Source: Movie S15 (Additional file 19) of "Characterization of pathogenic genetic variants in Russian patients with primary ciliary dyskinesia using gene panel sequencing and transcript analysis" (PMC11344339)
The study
The authors examine 21 Russian families diagnosed with primary ciliary dyskinesia, a group of inherited disorders of motile cilia, combining clinical examination, gene-panel sequencing, transcript analysis and high-speed video of ciliated airway cells.

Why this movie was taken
It is one of a series with one movie per proband. It shows living respiratory epithelial cells brushed from patient PCD-#15 II1, a 9-year-old girl homozygous for the missense variant c.461A>C (p.His154Pro) in CCDC103, which encodes a dynein-arm anchoring factor. The cells are in saline under a coverslip. Imaging is phase contrast with a 40x objective; there is no fluorescent marker, so colours report nothing specific. Recording was at 124 frames per second, in side and top views, and analysed in slow motion; the playback rate of this file is not stated. The first and last frames show different fields, so the file may join several clips. No scale bar or clock. Whether the brushing was nasal or bronchial is not stated for this movie.

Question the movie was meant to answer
Do the cilia on this patient's cells move, and if so, with what stroke pattern, amplitude and coordination?

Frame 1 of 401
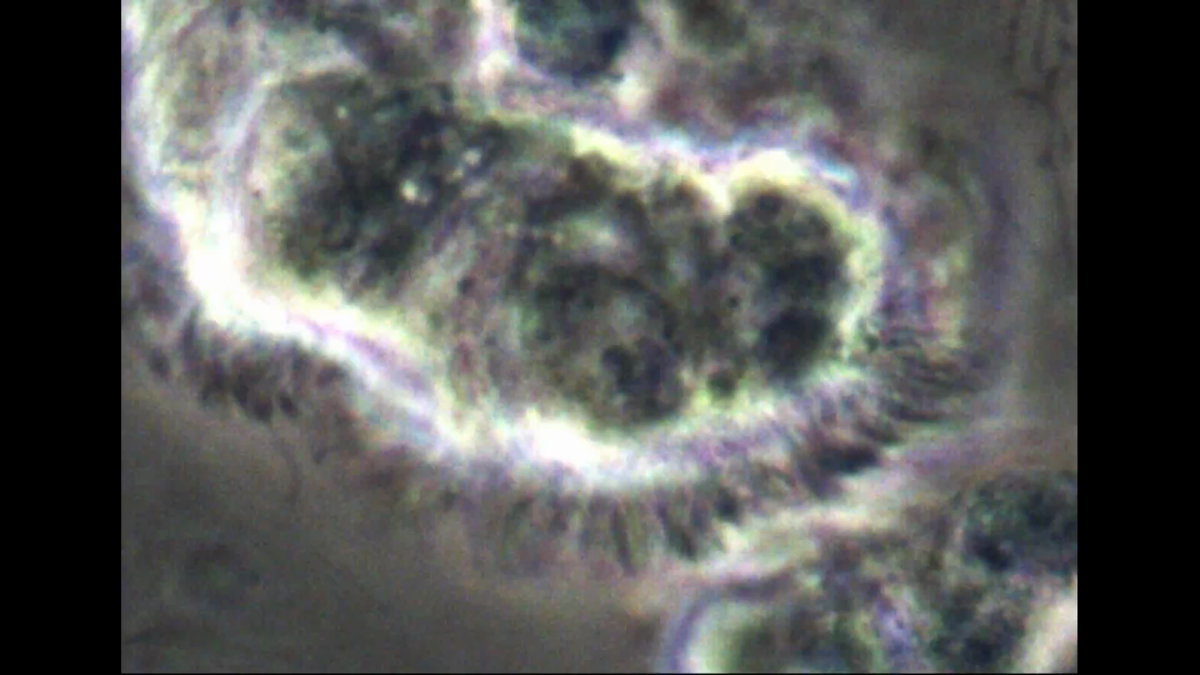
A small sheet of airway epithelial cells, freed by brushing, still holds its polarity: cell bodies packed with dark granular contents sit together, and their shared apical border carries a fringe of cilia along the free edge and around one end. The fringe is dense under the middle and at that end, but sparser along the stretch between the two ciliated patches, where cells may be non-ciliated or may have lost cilia in brushing.

Each motile cilium normally has nine doublet microtubules around a central pair. Outer and inner dynein arms walk along neighbouring doublets, and the sliding is converted into bending, giving a fast power stroke, a curved recovery stroke and waves that move mucus. CCDC103 is needed to supply cilia with these arms: it was first proposed to anchor them on the doublets, while newer work places it in the cytoplasm, helping to assemble them (PMC13663681). The p.His154Pro variant keeps partial function, and beat frequency in homozygous children ranged from 0 to 16.3 Hz (PMC4518667).

These cells have clearly built cilia, many of them standing outward, some gathered into tapering, tilted tufts. That fits a defect in the motor rather than in making cilia, though phase contrast cannot show dynein arms. One frame cannot separate a stalled cilium from one caught mid-stroke; the following frames must test whether they bend.

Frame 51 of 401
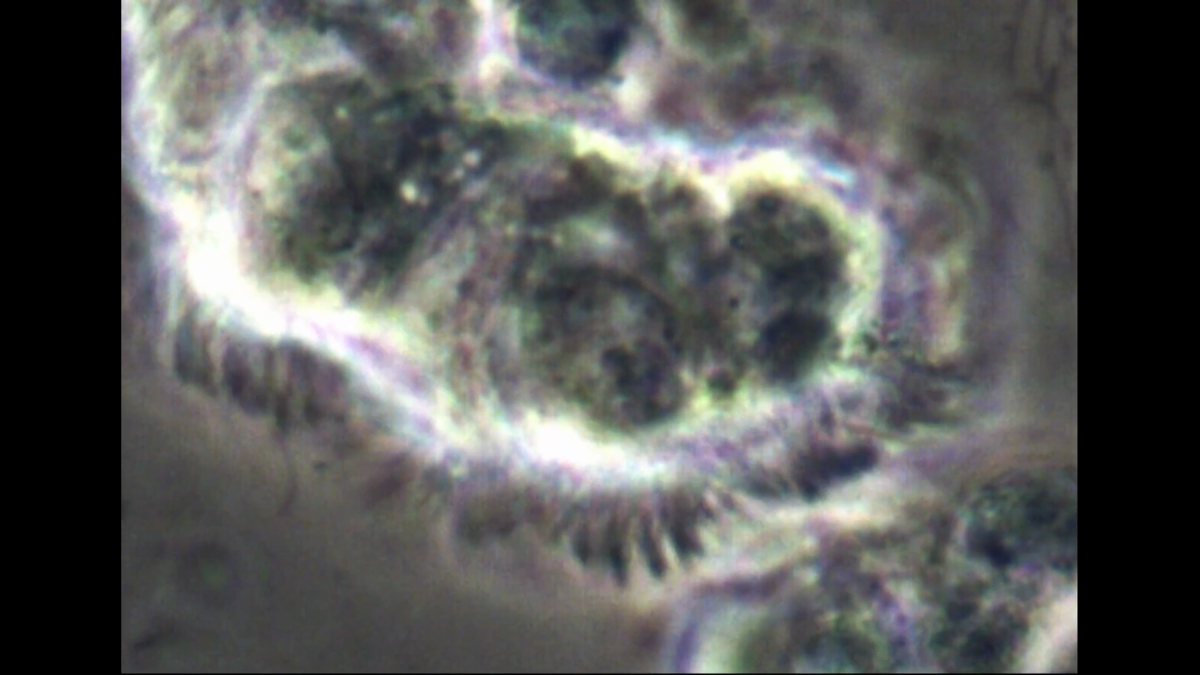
The cilia are beating, so enough dynein still reaches these axonemes to slide the doublets and bend them. Cell bodies and their granules stay in place while the fringe changes shape, which rules out drift of the whole sheet. Near the ciliated end, cilia gather into a dense, leaning tuft, splay into separate shafts, then gather again, about every 13–14 frames. Cilia under the middle bunch upright, lean toward the end and return about every 10.7 frames. The far patch also cycles, about every 13 frames.

Neighbouring cilia tilt together within a patch, but adjoining patches keep different rhythms, so the bunched end tuft and fanned middle cilia seen now hold no fixed phase. That is loose coordination between cells rather than one metachronal wave along the border. A separate clump of cells facing the fringe rocks about every 20 frames, near every second middle beat, probably because these cilia push it; the strokes therefore deliver real force.

Partial function would fit p.His154Pro, probably by leaving some dynein arms in place. Whether stroke amplitude is reduced remains open.

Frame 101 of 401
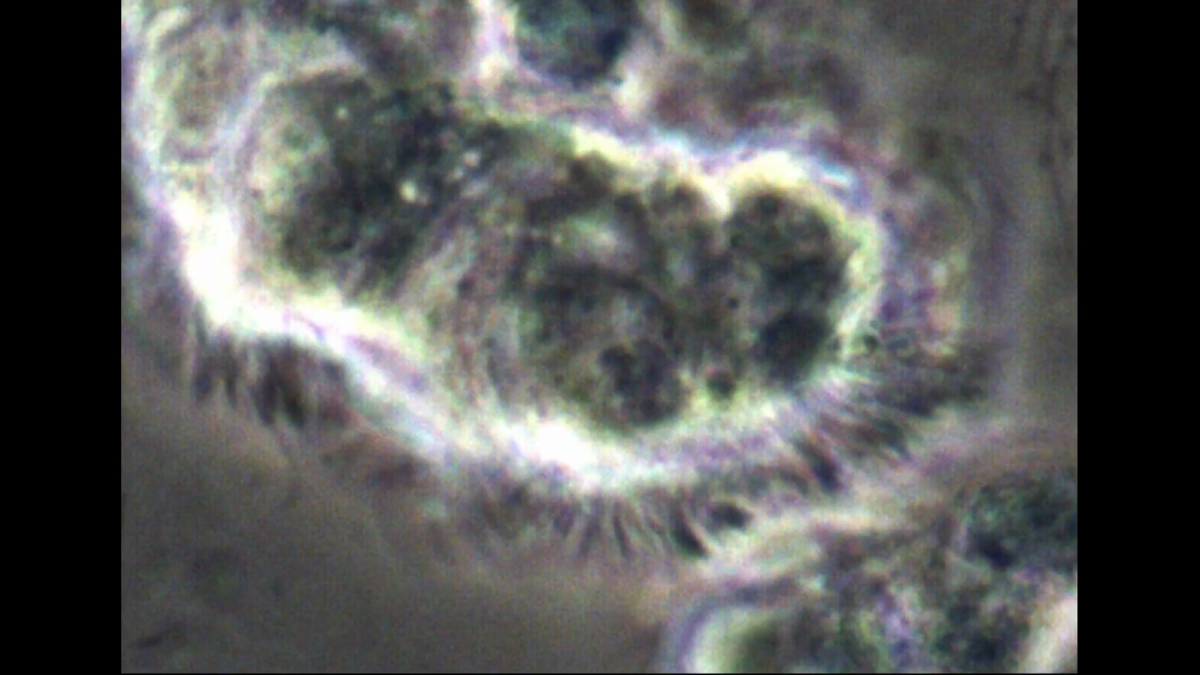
The cilia keep beating without running down, so the remaining dynein arms are driving repeated cycles of sliding and bending. The tuft near the end bunches and splays about every 13–14 frames. Under the middle, cilia complete almost five beats in the same interval, swinging from an upright bunch to a lean toward the ciliated end about every 10.4 frames, while the cell bodies stay fixed.

Because the two groups run at different rates, upright middle cilia and a bunched end tuft coincide only in passing. Each patch holds its own rhythm, and fluid coupling between them is too weak to lock their phases. The clump of cells opposite the fringe still rocks, about once for every two middle beats.

The swing of the middle cilia toward the end takes about half as long as their return. That asymmetry suggests a power stroke toward the end and a slower recovery. In the far patch some shafts bow and hook while others tilt, so axonemes bend along their length, not only at the base. Whether the arc is shorter than normal remains unsettled.

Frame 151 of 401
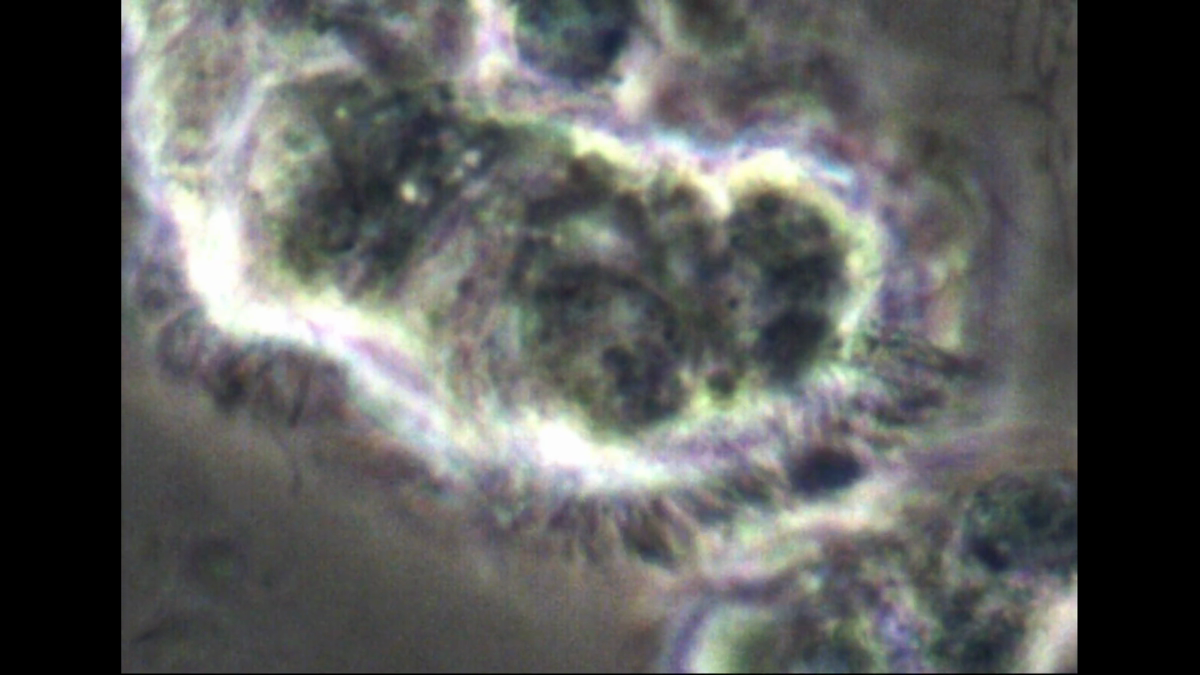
The cilia continue to beat, and the tuft between the middle and the end of the sheet keeps returning to the same posture. It gathers into a compact dark clump and opens into slanted shafts about every 14 frames, clumping four times, near frames 110, 123, 138 and now 151, in nearly the same place. This recurrence over fixed cell bodies argues against a trapped particle. The cilia probably overlap as they bend together, or swing toward the viewer and are seen nearly end-on, so the clump need not mean that shafts stick.

The middle cilia still beat faster, about every 10.9 frames, so they lean toward the end at some clumpings and stand upright at others; the two patches have no stable phase relation.

In the far patch, curved and hooked shafts again show axonemes bending along their length, presumably through retained dynein activity. There the tilt appears to pass from the side nearer the middle toward the far end, which suggests a local wave within the patch, although individual sweeping tips could look similar. Whether bending reaches normal amplitude remains unknown.

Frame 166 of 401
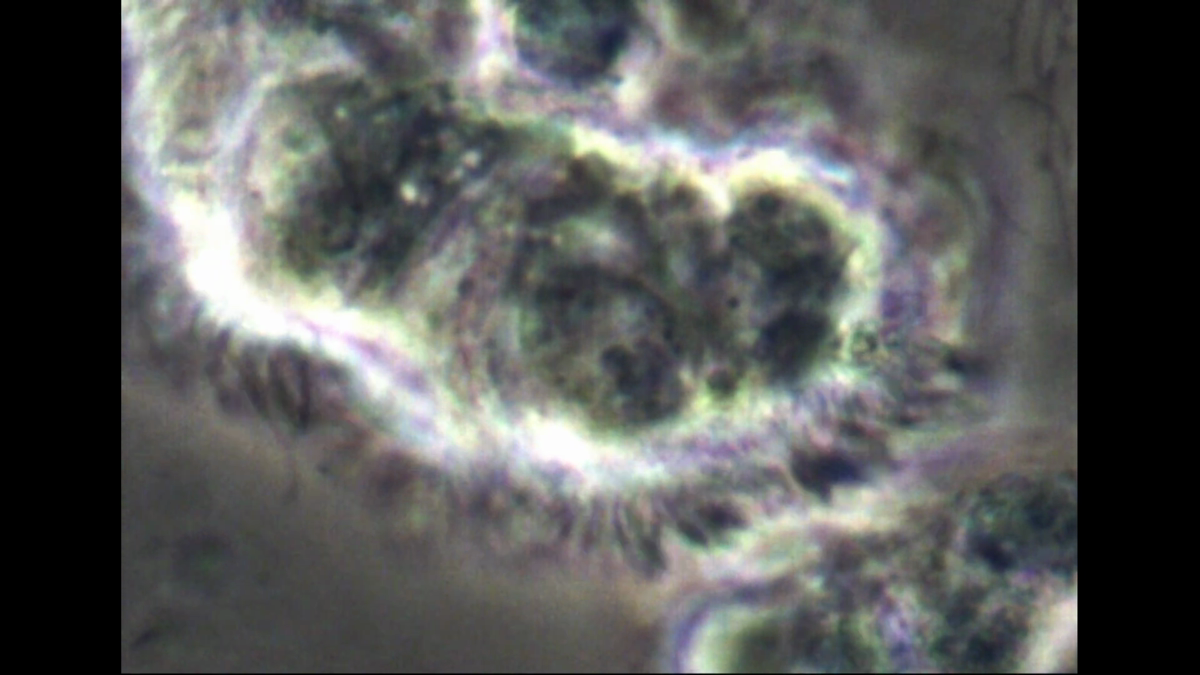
The end cilia complete about one bending cycle in this interval, and the middle cilia nearly one and a half, so retained dynein carries them out and back at different rates. The near-end tuft starts bunched, spreads into long slanted shafts, then gathers again into a dark clump in nearly the same place. The middle cilia lean toward the end, stand up in a fan, lean again and are now rising. The far patch opens from curved shafts into a comb, then tilts again.

Over the whole clip the middle cilia beat every 10.6 frames and the end cilia every 13.9. Motion jumps about every fourth frame, as if one recorded frame in five were missing. Allowing for that at 124 frames per second, the middle beats near 9 times per second and the end near 7. Both fall inside the range in healthy children, whose 5th to 95th percentiles are 6.3–13.5 Hz (PMC7545929).

Shafts mostly swing between upright and leaning toward the end, quickly outward and more slowly back, so a power and a recovery phase are probably both present. The limited arc may reflect a shortened stroke from partial arm loss, or viewing angle.

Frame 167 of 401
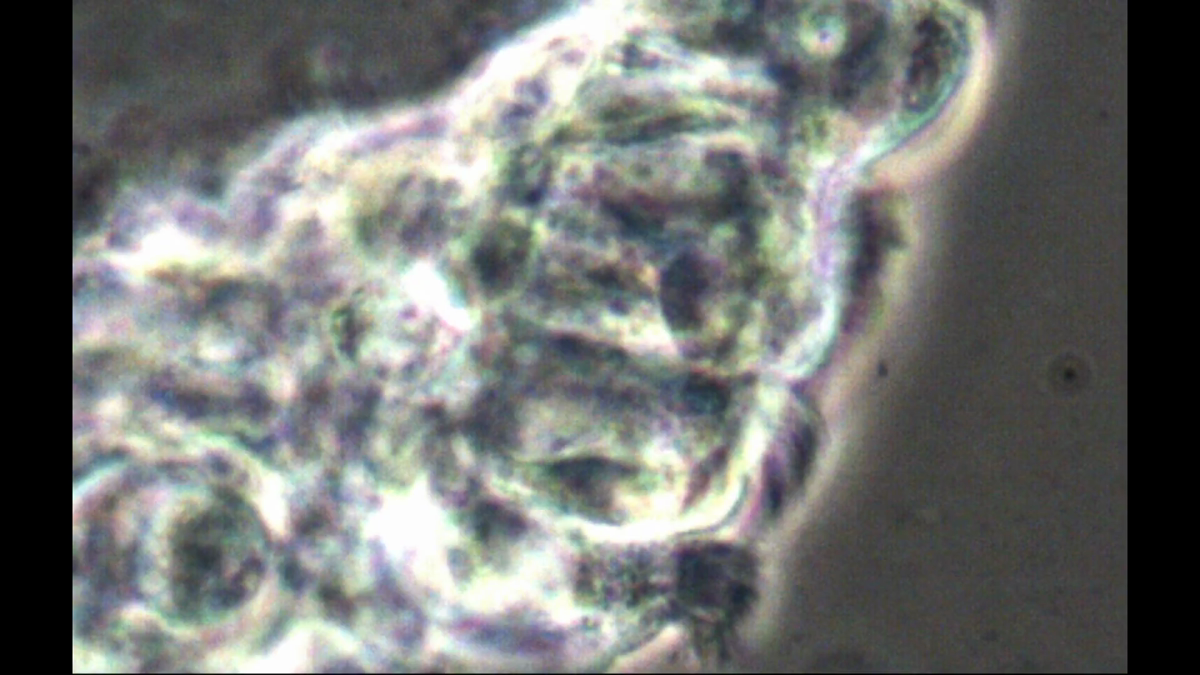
The recording has cut to another group of cells, so this change is not a response of the first sheet, and its beat cycle cannot be followed across the join. Here tall columnar cells stand side by side, with their long lateral boundaries running toward an apical border that faces open saline. They have kept their apical-basal polarity, giving a clearer side view of the stroke.

Cilia sit on this border in separate patches: two look low and swept along the surface, and a third forms a dense, dark tuft at the lower corner. The bulging cell at the upper end shows no clear cilia; it may be secretory, or damaged by brushing. These cells too have built cilia, consistent with a motor rather than an assembly defect.

The low posture could be one stage of a beat, a stalled bend or matting by mucus. Beating in the first sheet does not guarantee it here, since p.His154Pro can leave variable motility; later frames must show it.

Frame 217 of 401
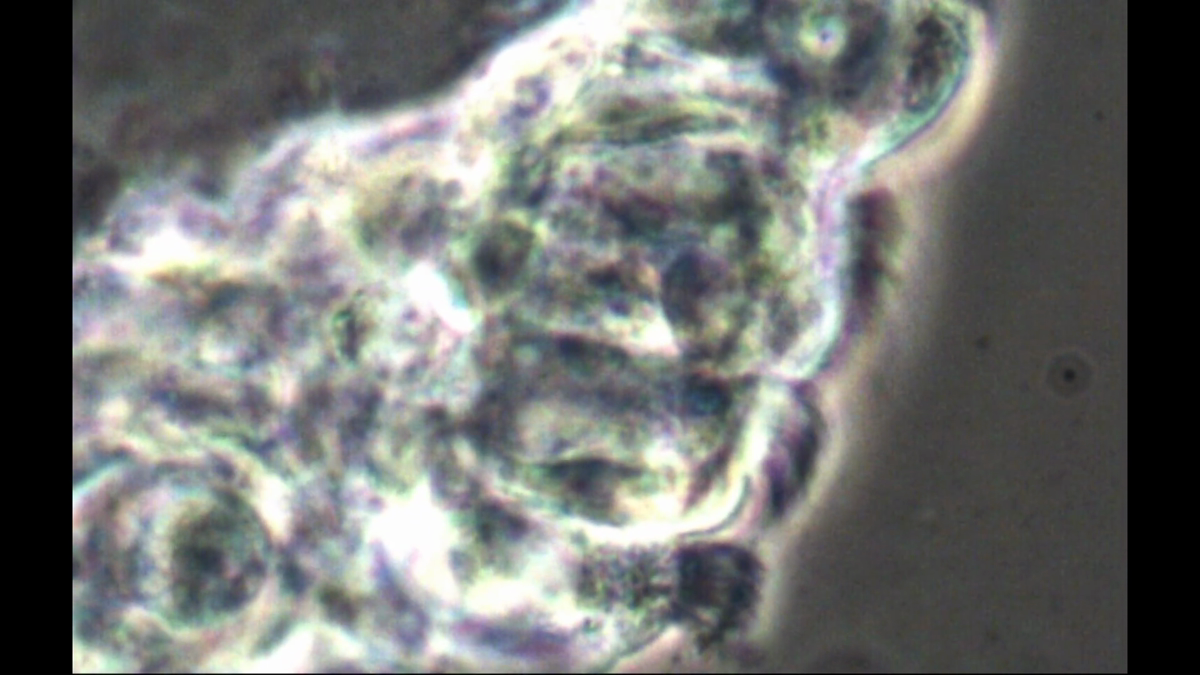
The cilia on these cells also beat, so the low, swept posture at the cut was a stage of the stroke, not a fixed stall or mucus matting. On the middle patch, low, packed cilia rise into separate arched shafts and fold back against the surface about every 11 frames. The curved shafts show that axonemes bend along their length, as retained dynein-driven sliding should produce. They open gradually and fold back rather faster, so slow and fast stroke phases can be told apart.

The upper patch keeps a quicker rhythm, about every 10 frames, with a brief outward flick of bunched cilia each time. The lower tuft is far slower: it switches between a compact block and slanted shafts near frames 170, 186, 201 and 216, holding each posture before changing quickly. Neighbouring patches therefore do not share one rhythm.

The cell bodies rock by less than a tenth of a cilium's length, while a ringed particle in the saline stays still, so cilia are probably shaking the sheet itself. A speck close to the border jitters in place and a second one lies farther out. The cilia stir nearby fluid, without visible transport.

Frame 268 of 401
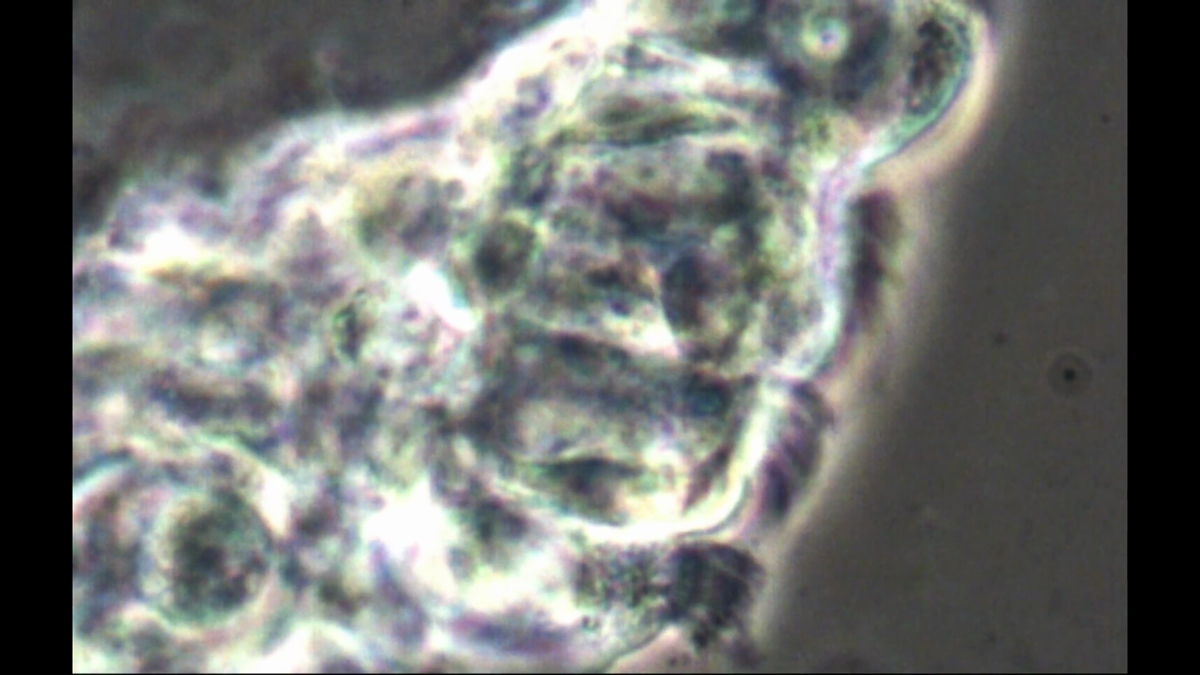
The cilia keep beating while the cell bodies rock only slightly, so retained dynein activity sustains the rhythm in this second group. The middle patch goes from low and packed to separate arched shafts and back between four and five times in this interval, about every 11 frames. Its shafts unfold curved and close to the border, arch outward, then fold quickly toward the lower tuft, which probably makes the unfolding the recovery and the fold the power stroke.

The lower tuft's slow beating is now clearer: it changes between a compact block and slanted shafts near frames 230, 244 and 260, and is spread out now. A full cycle takes about 30 frames, nearly three middle beats, with long holds and fast switches. Such stalling at the ends of a stroke could follow from too few working dynein arms, though damage by brushing could also slow this cell.

The upper patch lies close to its border for most of each beat, then its central cilia flick outward for two or three frames, as near frames 230 and 241. Its stroke is brief rather than absent. A particle just off the middle patch jitters without being carried off.

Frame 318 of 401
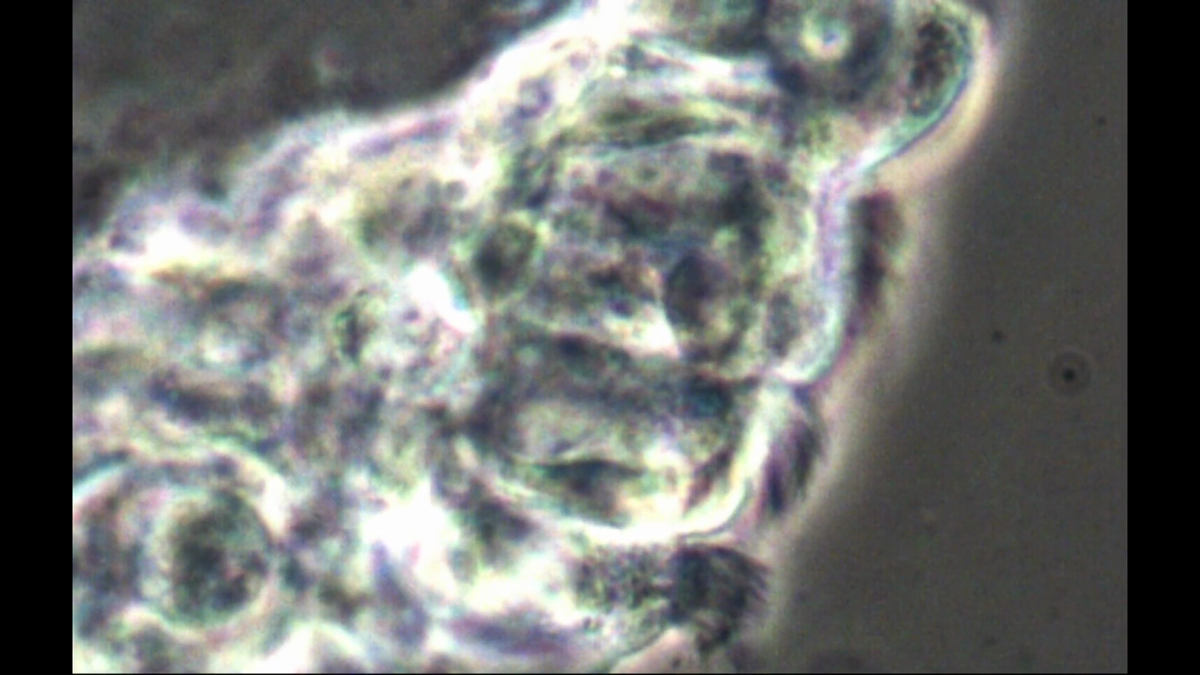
The cilia in this second group beat steadily, with the middle patch and lower tuft running at separate rates. The middle cilia arch and fold about every 11.4 frames. The lower tuft takes about 29 frames for one cycle, switching near frames 275, 289 and 304, and is turning from a compact block into spread shafts now. Any pairing of an arched middle patch with a compact tuft is therefore a coincidence of two unequal rhythms, not coupling through the fluid.

The upper patch is the fastest, about every 10 frames, although its changes are smaller than the middle patch's. A small visible excursion thus does not mean a slow motor: rate and stroke size vary separately from cell to cell, with viewing angle also affecting apparent size.

Farther out, the ringed speck stays fixed, probably stuck to glass. A smaller one rocks at the middle patch's beat with little net travel, so the stroke moves fluid well beyond the tips. Rocking without steady drift gives no evidence of directional flow there, but one particle cannot show that transport is poor.

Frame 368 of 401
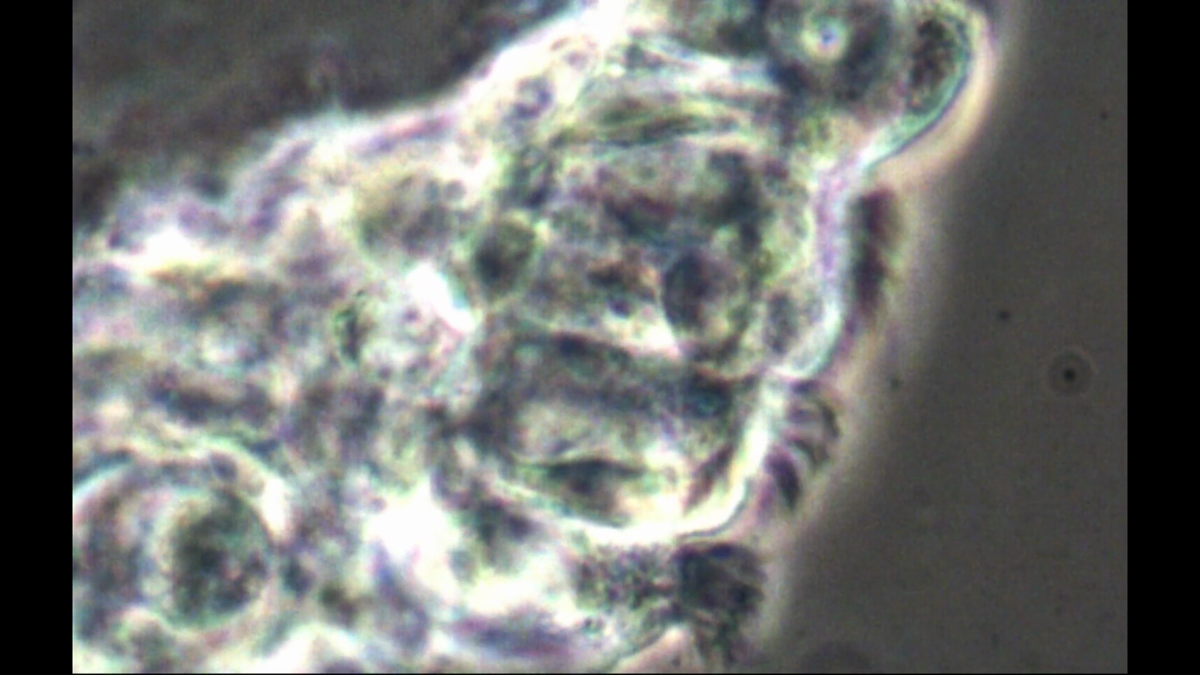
The cilia keep cycling without visible slowing. The middle patch arches and folds about every 11.4 frames, the same interval as before, so its motor output is steady beat after beat. The upper patch also holds its quicker rhythm, about every 10 frames, with a brief outward flick and smaller changes than the middle patch.

The lower tuft again takes about 29 frames per cycle. It stays spread until about frame 333, compact until 348, spread until 363, and is compact now. It pauses in each posture while the middle patch next to it completes more than one beat, so neither fluid flow nor contact entrains the slow cilia. Weaker dynein supply in that one cell would explain the lag; injury during brushing could too.

A speck just off the middle patch jitters over about a third of a cilium's length, at the rhythms of both the middle and upper patches, without being carried away. These cilia visibly agitate nearby fluid. Competing rhythms may limit net transport, but one particle under a coverslip cannot measure clearance.

